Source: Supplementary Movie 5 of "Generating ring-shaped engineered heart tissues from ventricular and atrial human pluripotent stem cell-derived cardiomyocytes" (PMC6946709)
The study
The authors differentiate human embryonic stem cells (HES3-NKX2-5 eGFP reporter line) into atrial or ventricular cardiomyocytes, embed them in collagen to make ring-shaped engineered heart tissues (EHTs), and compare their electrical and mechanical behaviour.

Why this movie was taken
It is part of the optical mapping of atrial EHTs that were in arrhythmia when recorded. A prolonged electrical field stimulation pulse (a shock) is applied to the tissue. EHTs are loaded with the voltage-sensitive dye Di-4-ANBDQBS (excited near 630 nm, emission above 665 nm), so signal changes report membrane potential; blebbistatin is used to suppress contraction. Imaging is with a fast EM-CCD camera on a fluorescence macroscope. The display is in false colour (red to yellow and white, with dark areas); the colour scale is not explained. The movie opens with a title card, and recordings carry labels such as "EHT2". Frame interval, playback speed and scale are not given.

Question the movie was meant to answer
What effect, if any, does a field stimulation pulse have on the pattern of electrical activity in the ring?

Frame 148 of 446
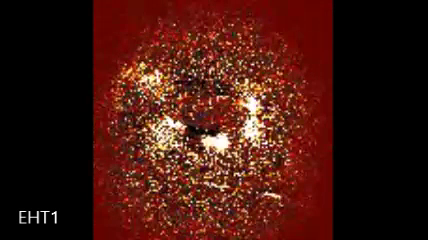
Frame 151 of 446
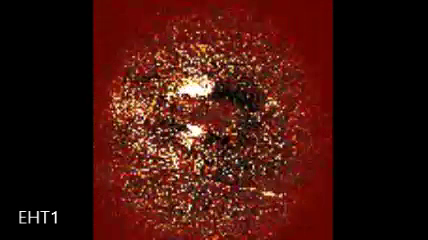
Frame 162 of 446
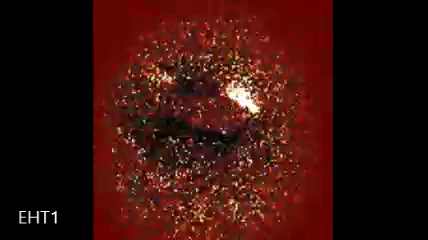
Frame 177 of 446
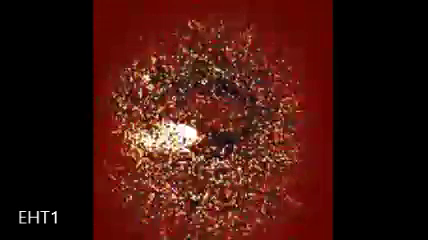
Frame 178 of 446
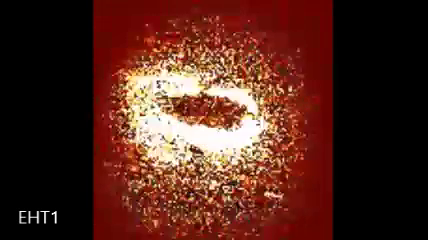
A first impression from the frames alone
Arrhythmia ends without ring-wide capture: the source falls silent at the pulse while its launched waves run on. Frames: discharges near 125, 131, 137, 143 and 149 are regular. The outside line flares at 148, no discharge follows near 155, and several wave groups remain separate at 148-151 and keep travelling before dying by about 171. In contrast, the flares at 178 and 208 accompany ring-wide responses. Inference: the 148 pulse may have stopped a small source by its local phase or polarisation, without exciting all tissue at once. This differs from the ring-wide response in EHT2 and suggests two routes to termination. A spontaneous stop is possible because this is a single event.

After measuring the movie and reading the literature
A pulse silenced a local source without whole-ring capture
In one lab-grown human atrial ring, a small rapidly firing patch stopped within one cycle of an electrical pulse that did not visibly fire the whole ring, and the waves it had already sent out travelled on until they died about 22 frames later.

What cannot be tested comes first: this is one event in one ring, with no sham interval and no varied phase, so the movie cannot prove that the pulse stopped the arrhythmia.

An arrhythmic ring can be rescued by firing all of it together, or by breaking the small source that feeds it. The first reader proposed the second for EHT1, and the pixels largely agree. A near-side patch discharges five times, at 125, 131, 138, 143 and 149, and each discharge sends a slow clockwise wave around the far side. A line in the bath, probably stimulus hardware or its artefact, flares at 148, 178 and 208, exactly 30 frames apart. Three of the four visible pulses, counting EHT2, light the whole ring. The one at 148 does not. The patch never fires again, yet three waves still reach the right end, at 155, 162 and 170.

The mechanism needs rewording. The fifth discharge fired at the pulse; its rightward exit failed. That limb was active in four of four earlier cycles and absent in the fifth, in every shifted measuring box. The near-right quadrant, which contains it, is brighter at 148-150 than in any of the other 52 frames examined, while the far-right quadrant is not raised at 149-151. Regional depolarisation or longer refractoriness is the likeliest cause, but it is inferred. Micro-reentry is also inferred: a phase winding appears close to the core and fails at larger radii.

The right end of the ring matters too. Three of three waves after the pulse, and two of two in the other direction before it, stop there. Whether this is true block or poor signal, no large loop took over.

Some results weigh against the reading. Waves were slowing already. The clip opens on the tail of an earlier flare, implying a pulse near 118. Thirty frames is 4.92 cycles, so a source already running then met a pulse at nearly the same phase and survived; alternatively, that pulse started it. Chance remains at about one in four.

The paper reports conversion by field stimulation, not this sequence. Fig 4d appears to place the pulse frame under 'Arrhythmia' and to show a later flash, on a quiet ring, as 'Field stimulation'. Core-dependent shock outcome, timing and delayed termination are known from rat monolayers, models and mouse hearts. What is left is one example in human atrial tissue.

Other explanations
1. Spontaneous stop at the pulse (about 25%). For: 1 event; only 5 cycles seen; a stop in a given cycle by chance is about 1 in 5 (inference); transit was already lengthening, 13 to 21 frames. Also against phase-specific pulse action: 30 frames is 4.92 cycles, so if the source was already running, the inferred ~118 pulse hit nearly the same phase without stopping it. Against the rival: block within 2-3 frames of onset with regional brightening; in EHT2 sectors keep firing for about 97 pre-pulse frames, longest gap 10-12 frames, but that is another ring.

2. The pulse prolonged refractoriness widely and the saturating, derivative-like display hides it (about 15%). For: no upstroke is needed. Against: far-side waves were not stopped (top peaks 151, 159, 166).

3. Focal source suppressed, no re-entry (can coexist with 1 or the best explanation). For: the winding is fragile. Against: arms alternate and one limb fails first.

4. Line flare not a pulse (<5%). Against: 30-frame spacing and onset with ring-wide capture in 2 of 3 flares.

5. Clip edit (<3%). No jump in frame differences at 147-152.

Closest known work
Nearest, opened: PMC4613729, shocks on optically mapped rat atrial monolayers. Same: outcome depends on what the shock does around the phase singularity; some shocks clear existing singularities and new ones form. Differs: even failing shocks activated large areas; 2D rat cells.

PMC10013017, opened: 2D simulation where well-timed weak pulses end spiral waves through local perturbations and remaining excitation dies out. Same principle; no tissue.

PMC6277892, opened: global light pulses in mouse hearts, with either annihilation at onset or later elimination of a perturbed spiral. Same: two routes. Differs: light, ventricle.

Abstracts only: PMC5434080, PMC4764807 (field unpinning models); PMC7031392 (circulating waves in hiPSC rings).

Left as new: one example in a human atrial engineered ring where distant waves visibly outlast the source after a pulse without ring-wide capture.

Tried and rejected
First line ROI missed the flare, corrected in a check. Phase winding fails at radii of 10 px and above, so a rotor is not claimed. Off-ring brightness did not separate 148 from ordinary wave peaks. Whole-tissue lower quartile ranks 150, 148, 149 first of 55, but by a small margin (60.6, 59.7, 57.9 against 55.7), and the far-right quadrant shows no sustained rise. The left-near quadrant peak at 150 (74 against 69) is weak evidence because a wave is passing. The 164-171 wave looked orphaned in stills; the kymograph traces it to the 149 discharge.

